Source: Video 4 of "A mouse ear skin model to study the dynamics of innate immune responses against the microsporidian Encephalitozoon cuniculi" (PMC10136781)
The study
The authors inject fluorescent spores of the intracellular parasite E. cuniculi into the ear dermis of living, anaesthetised LysM-EGFP mice and film innate immune cells and spores.

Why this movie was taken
To view the injection site a few hours after inoculation of 10 million spores per ear. EGFP (green) marks phagocytes, mainly neutrophils and monocytes/macrophages. Spores were prelabelled with Calcofluor White, a chitin dye; magenta here is presumably this channel (blue in the paper). Epidermis and hair follicles can autofluoresce. Single panel, spinning-disk confocal, average projections of z-stacks. The caption gives 4 h 15 to 4 h 35 post-infection, stacks 7 s apart; the printed clock, apparently h:min, runs 04:15 to 04:21 over 7 frames. Scale bar 50 µm.

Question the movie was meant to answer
How do phagocytes behave around the injected spores, and where are the spores relative to these cells over time?

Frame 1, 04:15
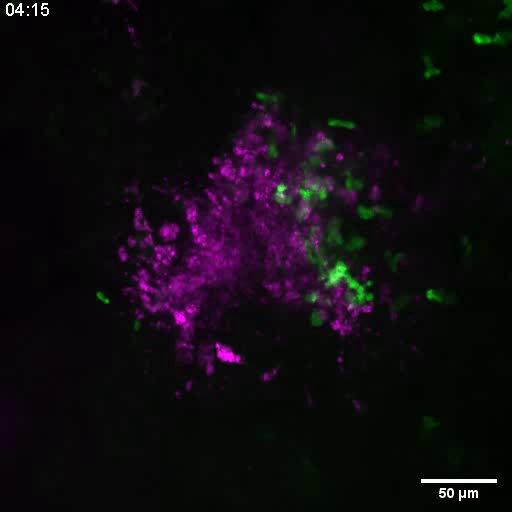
An intracellular parasite has been deposited in living ear dermis, and innate immune cells have gathered at the injection site. *E. cuniculi* spores are about 2 µm long, with chitin walls that hold Calcofluor and a coiled polar tube that can inject the parasite into a host cell; they can also enter by being phagocytosed [PMC7040029]. In other skin injuries, resident cells and damaged tissue release attractants, neutrophils leave the vessels within hours, and monocytes follow. The needle wound alone draws LysM-EGFP cells, as this study's saline-injected ear shows, so their presence here need not be a response to the spores themselves. The film tests how these phagocytes move around the spores and whether they take them up.

At 4 h 15 the spores still form a dense deposit roughly 150 µm across, so clearance is far from complete. Phagocytes have already reached it, but unevenly: they crowd into one flank, some packed into a bright cluster, while the opposite flank has very few. Several cells in the surrounding dermis are elongated, up to about 17 µm, a shape typical of crawling leukocytes, though movement cannot be judged yet. EGFP and spore signal coincide at the crowded flank, suggesting contact or uptake, but projection through depth could also superimpose them. Compact, cell-sized spore clumps lacking obvious EGFP may be aggregates or, possibly, spores inside EGFP-low resident macrophages.

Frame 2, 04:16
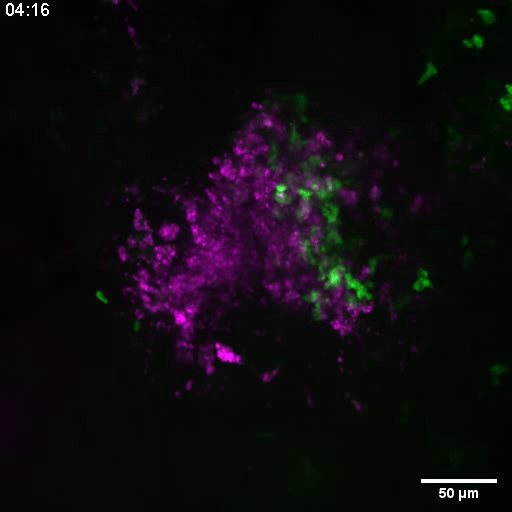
The phagocytes are migrating while the spores stay put. Over about a minute the spore clumps keep their positions, so the dermis has not drifted and the displacements are the cells' own. On the crowded flank, cells lying just outside the deposit have left their places and EGFP now forms a more continuous band along its edge. The EGFP-covered area within this side of the deposit stays the same, and that just outside it shrinks, so the cells have rearranged without a net gain; some probably moved into the band, while others may have changed depth. An outlying cell, if it is the same one, has moved about 12 µm toward the deposit and changed from elongated to lobed, a speed and shape change typical of neutrophils crawling by actin-driven protrusion.

The bright cluster and a cell at the spore mass barely move, probably held by contact with spores or neighbours. The opposite flank gains no phagocytes, and its one bright cell stays nearly still. The EGFP-low spore clumps also stay fixed, fitting either aggregates or sessile macrophages.

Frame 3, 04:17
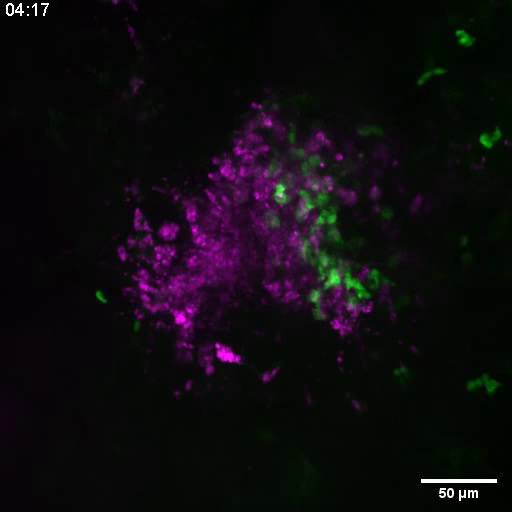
Phagocytes keep crawling and reshaping in the dermis beside the crowded flank, while the spore deposit still does not move. One outlying cell stays roughly in place but stretches into a thin, curved body about 19 µm long, and another, farther from the deposit, spreads into a lobed, extended form. Such shape changes fit actin-driven probing by neutrophils, even without net advance. A dim elongated cell appears just outside the deposit, and a bright cell near the band is gone. The gaps between frames are too long to tell whether these cells migrated laterally or changed depth, so this interval does not show purely inward traffic.

Within the band, individual cells rearrange. The bright cluster and its elongated neighbour keep their shapes and places, suggesting a stable holding site. At the neighbour's outer end, a thin, curved cell beside a spore clump gives way to a rounder, lobed one roughly 11 µm away, probably the same cell contracting as it crawls along the deposit's edge. EGFP-spore overlap continues without any spore clump being carried off, so uptake remains unproven. The opposite flank still recruits no one.

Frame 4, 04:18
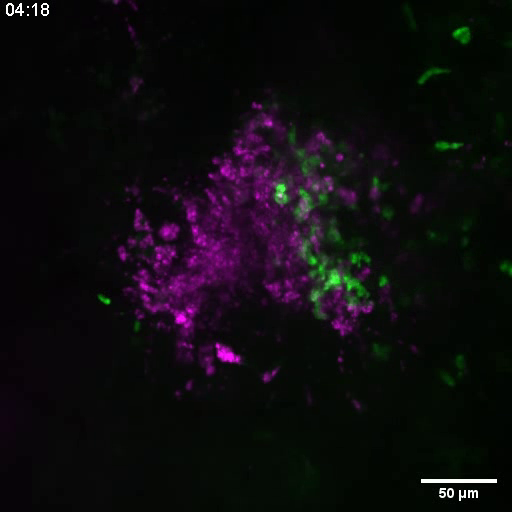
Phagocytes are now turning over at the crowded flank while others crawl through the dermis around it. A bright pair midway along the band has gone, leaving a gap, so the continuous edge noted at 04:16 was transient rather than steady accumulation. Nearby, EGFP-bright cells newly border two stationary spore clumps, one curving partly around its clump. That could be contact or early engulfment, but neither clump is carried away.

Farther out, a lobed cell is replaced by a stretched one about 28 µm nearer the deposit. If it is the same cell, it is a very fast crawler, most likely a neutrophil. Another cell rounds up, and the curved one keeps its place. Elsewhere cells appear or vanish, as expected if they pass through the imaged depth.

The bright cluster and the cell lodged in the spore mass persist, the latter still enclosing mixed EGFP-spore signal, which could be ingested spores. On the sparse flank, the lone phagocyte shifts only about 3 µm, so the response remains lopsided.

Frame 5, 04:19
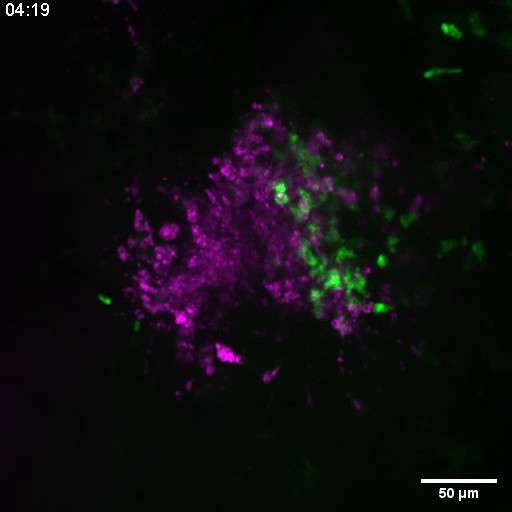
Phagocytes are sampling spores through brief contacts rather than settling on every clump they touch, and their coverage of the crowded flank begins to grow, by about 15% in this interval. The two clumps newly bordered by EGFP-bright cells at 04:18 have already lost that close wrapping and remain in place, so the early engulfment I suggested there now looks more like transient probing. Meanwhile, a bright cell sits against spores at the deposit's outer corner, its thin tail pointing away, as expected of a neutrophil whose front faces the spores, and another compact bright cell appears farther along the same edge. EGFP also newly overlaps the outermost clump nearby, through contact, early uptake or a cell passing above or below it.

Dim cells have appeared in the dermis just beyond this flank, one touching another isolated clump, while several farther out have vanished. This could be inward traffic, but exchange through depth is equally possible. The curved cell straightens to about 25 µm while staying nearly in place. The bright cluster and the lodged cell hold, and the sparse flank is unchanged.

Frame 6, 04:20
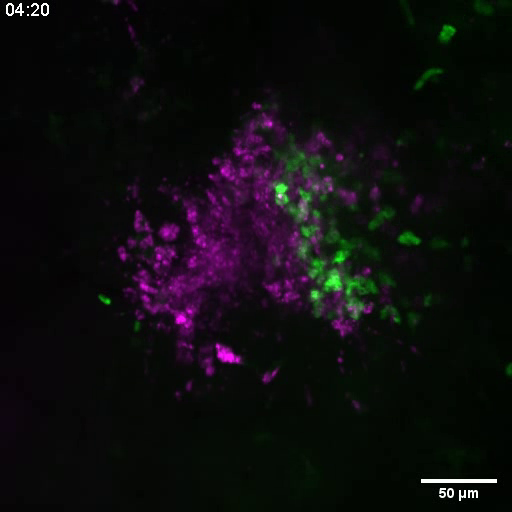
More phagocytes now occupy the crowded side of the spore deposit, although individual contacts remain short-lived and the spores stay behind when cells leave. EGFP coverage of this flank grows by about a fifth, mostly within the spore-rich band and hardly at all in the dermis just outside, as expected if cells are moving inward, though some could be rising from another depth. EGFP no longer overlaps the outermost clump, which remains intact, so the possible early uptake at 04:19 was more likely brief contact or a cell at another depth. EGFP now covers spores about 15 µm inward, perhaps from the same cell moving on. The bright tailed cell is gone from the corner; a dimmer, arched cell, possibly the same one reshaped, now curls around a small stationary clump nearby. The isolated clump touched a minute ago is also bare, with a brighter, lobed cell about 12 µm away.

In the outer dermis, the curved cell bends again and returns to almost the shape and place it held at 04:18, so it is flexing on the spot rather than advancing.

The lodged cell still holds a spore-rich core rimmed by EGFP. Its persistence makes it the best candidate for ingestion, though projection cannot prove it. The sparse flank is unchanged.

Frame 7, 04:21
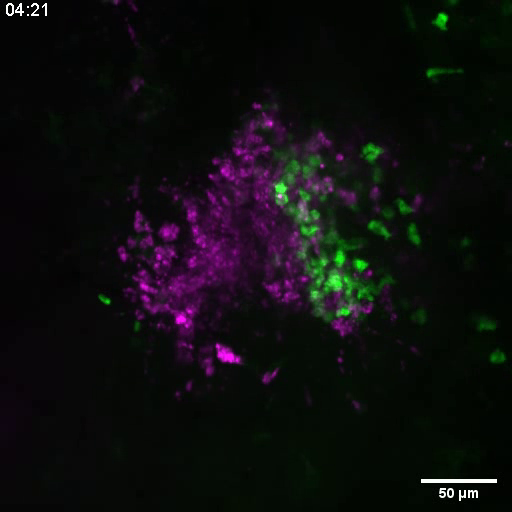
Phagocytes increase further on the crowded flank, with EGFP coverage up by about a third in this interval, while the spore deposit keeps its shape. Three well-defined EGFP-bright cells lie in the dermis just outside it, one against an isolated spore clump, and a lobed cell has appeared farther along this edge. One cell at the field margin, if the same, has moved about 11 µm toward the deposit. This fits continued recruitment, though some cells may have entered from another depth.

Contacts remain brief: the arched cell has gone, leaving its clump behind, while a bright cell again abuts one of the clumps first wrapped at 04:18. The long outlying cell straightens once more, back to the shape and place it had at 04:19, so it keeps alternating between two postures without migrating.

The bright cluster and the lodged cell with its spore-rich core persist; the sparse flank gains no phagocytes. Over six minutes, phagocytes probe individual clumps and build up on one side without visibly clearing spores. Ingestion is possible but unproven, and the cause of the asymmetry is unknown; an uneven attractant or vessel supply is one guess.

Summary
LysM-EGFP phagocytes, probably mostly neutrophils, crawl toward and probe *E. cuniculi* spores deposited in the ear dermis. Resident-cell and damage signals likely drew them, as in other skin injuries; the study's saline-injected ear also gathers EGFP cells, so this film alone cannot show how much of the response the spores cause. At 04:15 they already crowd one flank of a spore deposit about 150 µm across. From 04:15 to 04:18, cells stretch, round up and shift, some by 10 µm or more per minute if identities are matched correctly, while spores stay put and EGFP coverage barely changes. One outlying cell, easier to follow, creeps about 33 µm in six minutes. From 04:18 to 04:20, several phagocytes border individual spore clumps and then leave them behind, so contact is often brief. One bright cluster and one cell lodged in the spores persist throughout. Between 04:18 and 04:21, EGFP coverage of the crowded flank rises in every interval, by more than half overall, consistent with continuing recruitment, though exchange through depth could contribute. The deposit shows no visible clearance: its slight dimming is no greater on the crowded side than on the sparse side, fitting bleaching. The opposite flank gains essentially no phagocytes.

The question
The movie answers this partly. Phagocytes migrate around the spores, change shape, contact clumps briefly and gather on one side; comparing 04:18 with 04:21 shows the denser gathering, and 04:18 to 04:20 shows the short contacts. Spores remain mostly outside visible EGFP-bright cells, in a fixed deposit, and none is clearly carried away. The lodged cell, with spore signal rimmed by EGFP and clearest from 04:17 onward, is the best candidate for uptake; an elongated body beside it, where EGFP and spore signal share an outline, is another. The brightest spore mass shows almost no EGFP signal, so such overlap is not spore dye leaking between channels. Depth projection still cannot separate ingestion from superposition, and the roughly one-minute gaps prevent secure tracking of most cells. Spore viability and host-cell infection are not tested.

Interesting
1. The response is lopsided: phagocytes crowd one flank while the opposite one stays nearly empty. Vessel position, uneven attractant or injection damage could explain it. The saline-injected ear also gathers its EGFP cells in uneven patches, so spores are not required for patchiness. I am confident of the pattern within the imaged depth, but not its cause. Labelling vessels, imaging deeper and injecting inert beads would help.

2. Many phagocytes within the spore-rich band look compact, while several in the outer dermis are elongated. Contact with spores or neighbours may arrest them, as in neutrophil swarming, where clustered cells desensitise to their own attractants [PMC9038224]; crowding could do the same. The rise in coverage after 04:18 would also fit swarm-like recruitment, but equally a steady inflow. Confidence is moderate for the shape difference, low for swarming. Faster 3D tracking with LTB4-receptor blockade would test it.

3. The lodged cell keeps its spore-rich core for six minutes while other contacts break, and the core brightens slightly while the deposit as a whole dims. It could be a phagocyte holding and compacting ingested spores, or two superimposed objects, one shifting into focus. Confidence in persistence is high, in ingestion low. Optical sections with a membrane dye and an outside-only spore antibody on fixed tissue would distinguish them; Ly6G and macrophage markers would identify the cell.

